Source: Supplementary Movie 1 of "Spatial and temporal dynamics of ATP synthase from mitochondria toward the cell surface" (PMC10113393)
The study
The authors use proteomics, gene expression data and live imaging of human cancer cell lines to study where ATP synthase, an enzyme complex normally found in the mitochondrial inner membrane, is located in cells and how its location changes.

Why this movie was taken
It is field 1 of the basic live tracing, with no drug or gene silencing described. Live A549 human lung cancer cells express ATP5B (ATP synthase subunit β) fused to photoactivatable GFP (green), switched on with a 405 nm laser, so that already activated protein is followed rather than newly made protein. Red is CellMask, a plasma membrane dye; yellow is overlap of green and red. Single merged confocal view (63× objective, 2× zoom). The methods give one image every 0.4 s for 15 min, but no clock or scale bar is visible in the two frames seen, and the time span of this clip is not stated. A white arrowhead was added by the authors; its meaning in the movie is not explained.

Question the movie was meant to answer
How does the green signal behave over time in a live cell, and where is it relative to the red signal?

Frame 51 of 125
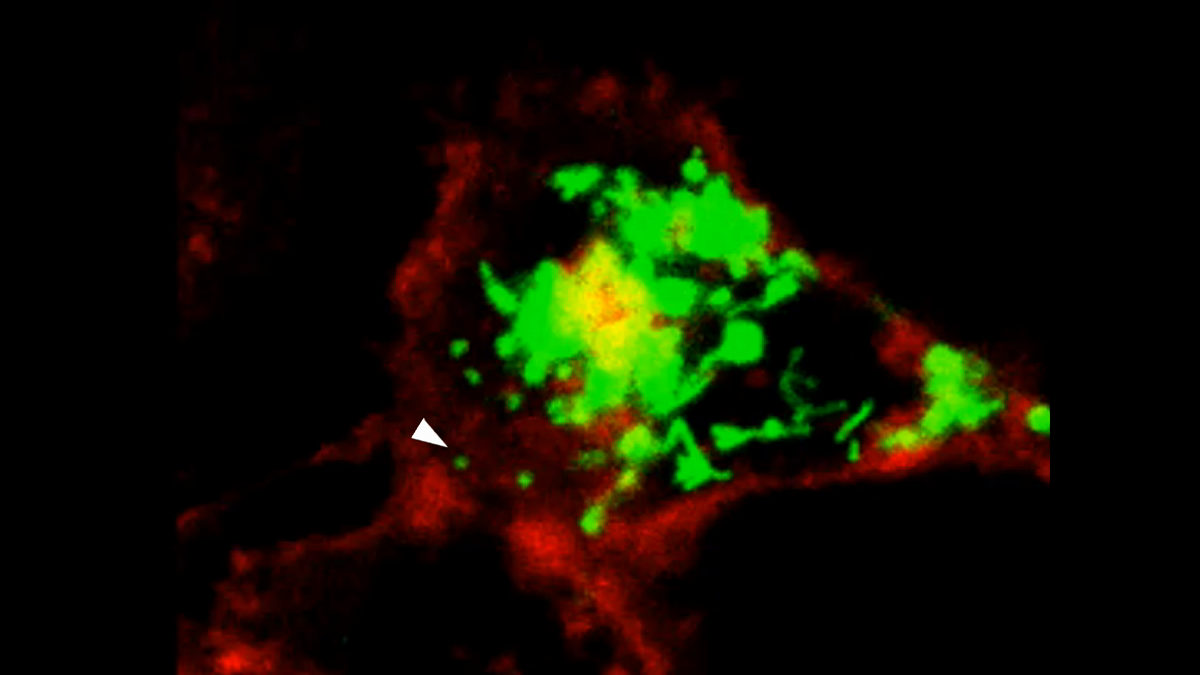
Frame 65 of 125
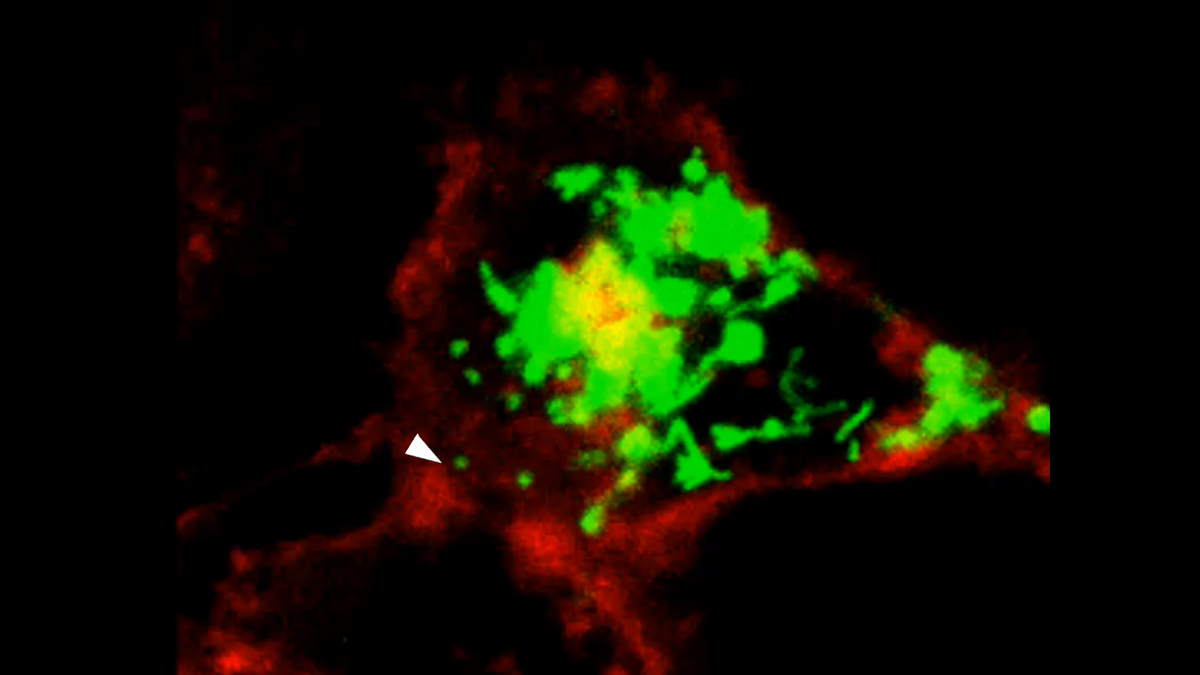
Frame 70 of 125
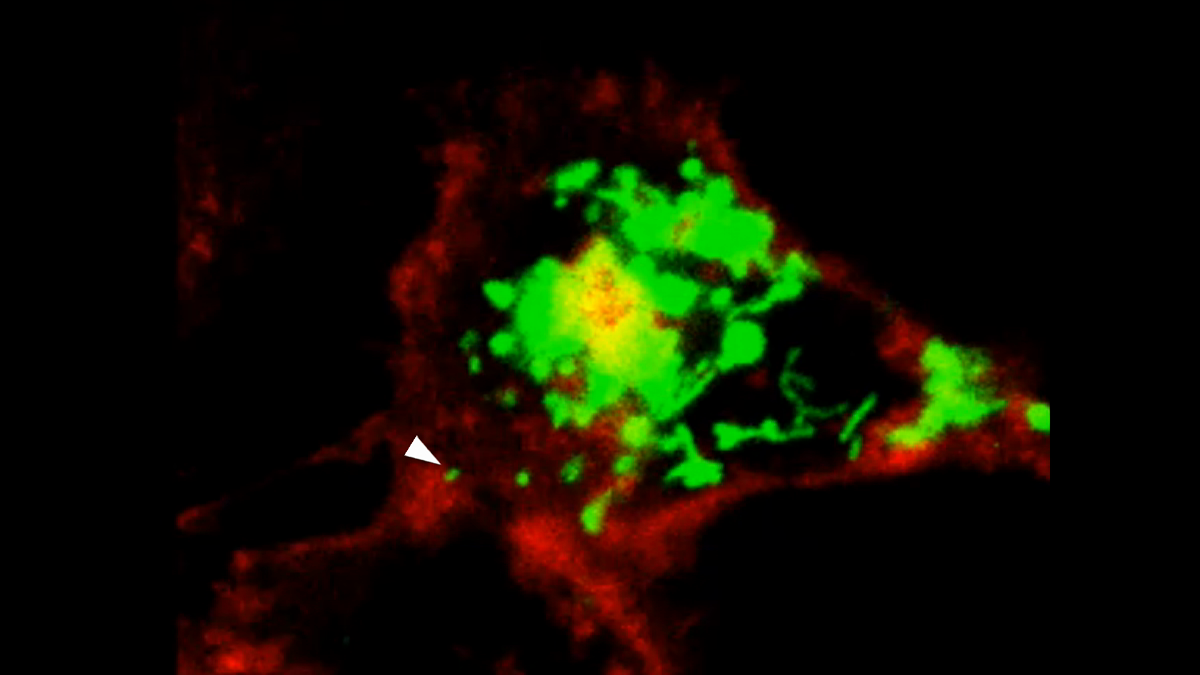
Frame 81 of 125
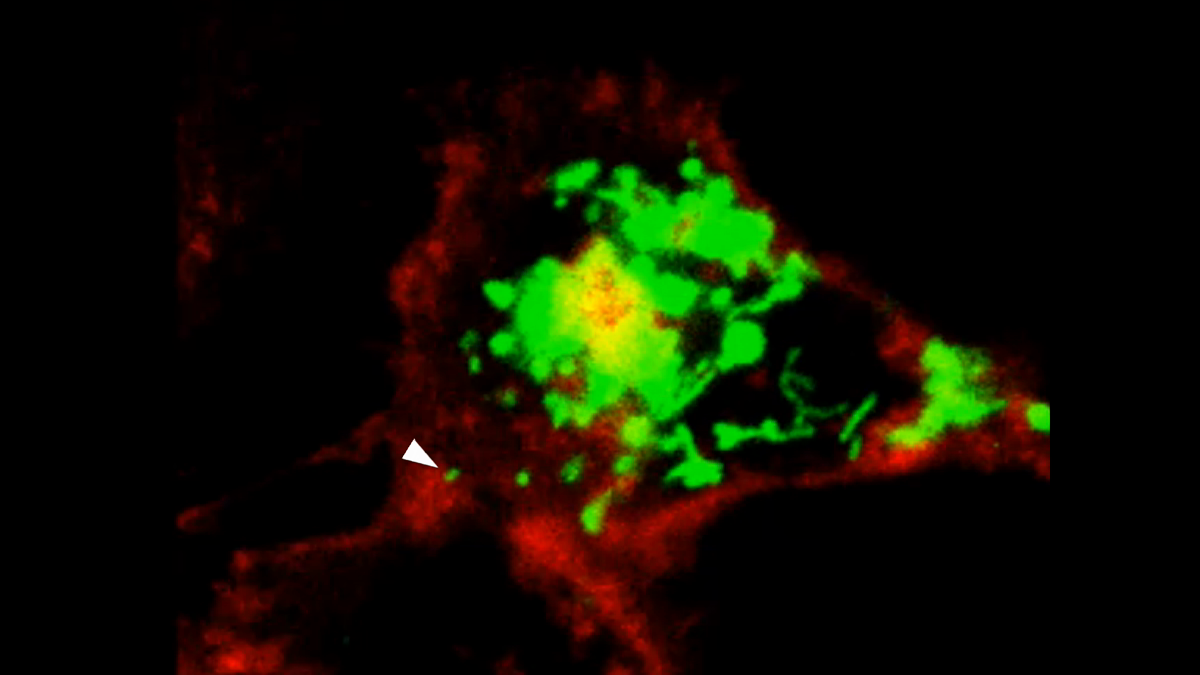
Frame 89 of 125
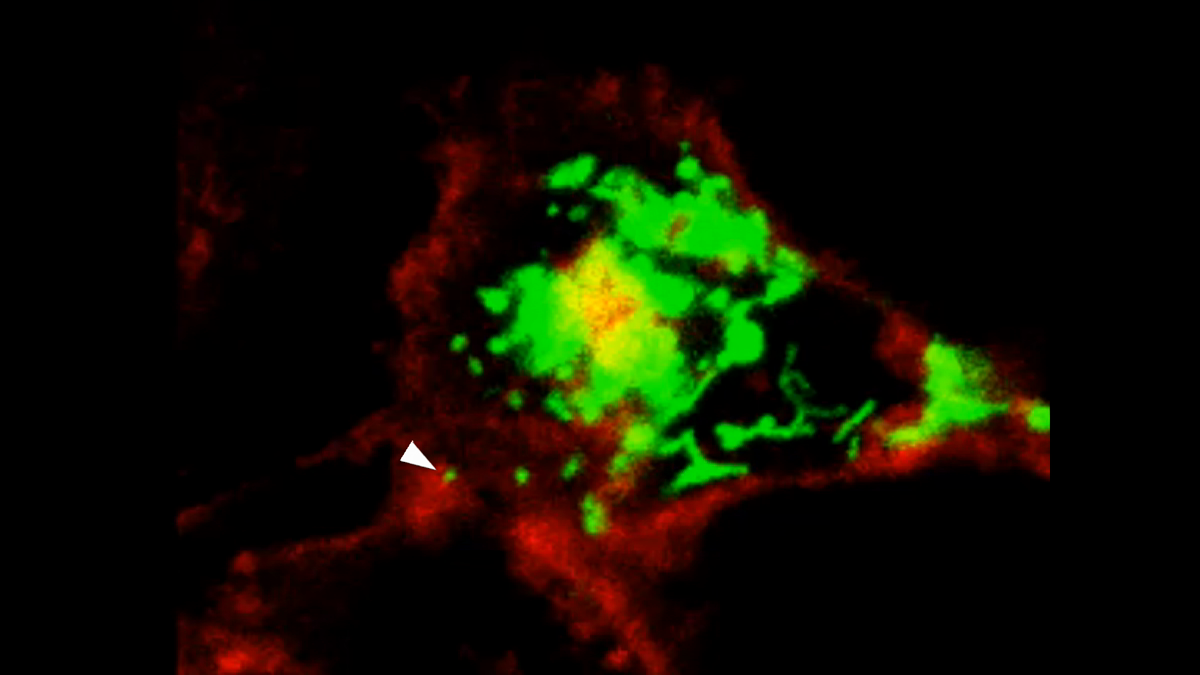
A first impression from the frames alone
An ATP5B tubule tapers, rounds up, and a small separate body then appears beyond its tip. Seen: a pointed projection is a long tapered tubule at 51-65, a compact knob at 70, still pointed at 89, and a rounder body with a small separate one beyond it at 108-117. Known: mitochondria shed small pieces by tip fission and by budding of mitochondria-derived vesicles. Inference: this could show a small ATP5B carrier forming from the network, the step that would come before the marked body's journey. An unrelated body entering the section would look the same.

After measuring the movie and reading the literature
Mitochondrial tip shortens; small piece appears beyond it
Once, in one live lung cancer cell, a pointed mitochondrial protrusion shortened into a round knob and a small glowing piece appeared just beyond it, which is most simply ordinary mitochondrial division at a tip, but the moment of separation was not imaged and arrival from another focal plane cannot be excluded.

What is seen is one event in one cell. On the left of the bright mitochondrial mass, a tapered ATP5B protrusion shortens to a knob, stays pointed, and then a rounder knob with a small separate body beyond it appears. Drift and bleaching do not explain it. What could not be tested comes first: there is no z-stack, no image within the interval of release, no second marker and no DRP1 test for this event. The origin of the body is therefore unproven.

The evidence is thinner than the frame numbers suggest. The clip holds seven stills shown repeatedly, so the event spans four images, about 4 to 8 seconds apart by matching to Fig. 1e (inferred). Movie 2 is the same cell enlarged 1.6-fold, and its first six images are Movie 1's last six. It is no replicate, but it continues the story. The gap, nearly black at first (16 grey levels), filled to 42 and then 96; one image later a body stood clear. That last step is a jump of about a micrometre, and my detector counted the body as new, so identity is inferred.

For a piece shed from the tip: the body first lies about half a micrometre from the last tip position, its neighbours were not used up to supply it, and area in the region rises by 97 to 142 pixels against a body of 533. Against: the tip had already retracted for two images; summed signal rises or falls depending on the region chosen and swings as much elsewhere; and at the top edge of the same cell a similar picture arose from a body already there. None of three independent movies showed a detachment in the frames I sampled.

I put ordinary tip fission at about 50%, a body from another plane or passing by at 30%, and a persistent neck at 17%. A dedicated vesicle is unlikely, since the body is as large and bright as neighbouring fragments. That this is the step before the marked body's journey is not supported: the arrowed body is present in the first image.

In the passages read, the paper does not describe the event, and its enlarged boxes leave it out. The nearest opened paper, on tail-autotomy fission, already describes protrusion, rounding and disconnection; KIF5B-driven tubules are also known. What remains new is at most one unproven example. A practical by-product is that Movies 1 and 2 share a cell and images and should not be counted as two cells.

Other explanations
1) Unrelated mitochondrion entering the optical section or passing by, about 30%. For: at the top edge of the same cell a faint body was already beyond the tip in the first image, then touched and later looked released; bodies dim and brighten between images. Against: no faint precursor at this site even at gain 6; area roughly offset.
2) Body and knob joined throughout by a thin or out-of-plane neck, separating later or never, about 17%. For: gap refilled at M2 7-8. Against: no connecting signal at M2 9-10, if that is the same body.
3) Mitochondria-derived vesicle or dedicated ATP5B carrier, about 3%. Against: about 0.5 um apparent size, as bright as neighbouring fragments; MDVs are typically much smaller (established knowledge). No marker, so untested.
4) Artefact of compression or display, <1%: identical shapes in two separately encoded files. The repeated stills do exaggerate apparent duration.

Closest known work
PMC10998583 (opened, passages read), the nearest: tail-autotomy fission; a thin tubule protrudes from a rounding mitochondrial body and disconnects, 6.8-14.3% of spontaneous fissions in five cell lines; other tubules retract. Same: protrusion, rounding, separated piece. Differs: outer-membrane marker, resolved tubules, not A549, not ATP5B. What is left as new: at most one unproven example in an A549 cell with an ATP5B label.
PMC7478960 (opened, passages read): KIF5B-driven mitochondrial tubules extend and retract; shedding is not its subject.
PMC10113393 (source, opened, passages read): DRP1 and KIF5B needed for ATP synthase transport.
PMC10157309 (not opened, search opening only): isolated yeast mitochondria release about 100 nm vesicles, without the fission machinery; title states functional ATP synthase inside.
The primary paper on midzone and peripheral fission did not come up in my searches.

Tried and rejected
125 frames as time points: rejected, 7 images. Movie 2 as a replicate: rejected, same images. Top-edge knob and body as a second release: rejected, the body preceded the contact. Signal conservation as proof of release: rejected, sign depends on ROI width, swings elsewhere are as large, and the mass is near display saturation. Base rate of new isolated objects: no rate claimed; the detector flagged this body, the M2 9 body and several others, including arrowhead, threshold and crop-edge joins. First registration attempt stopped at the edge of its scale range and was replaced by a check.

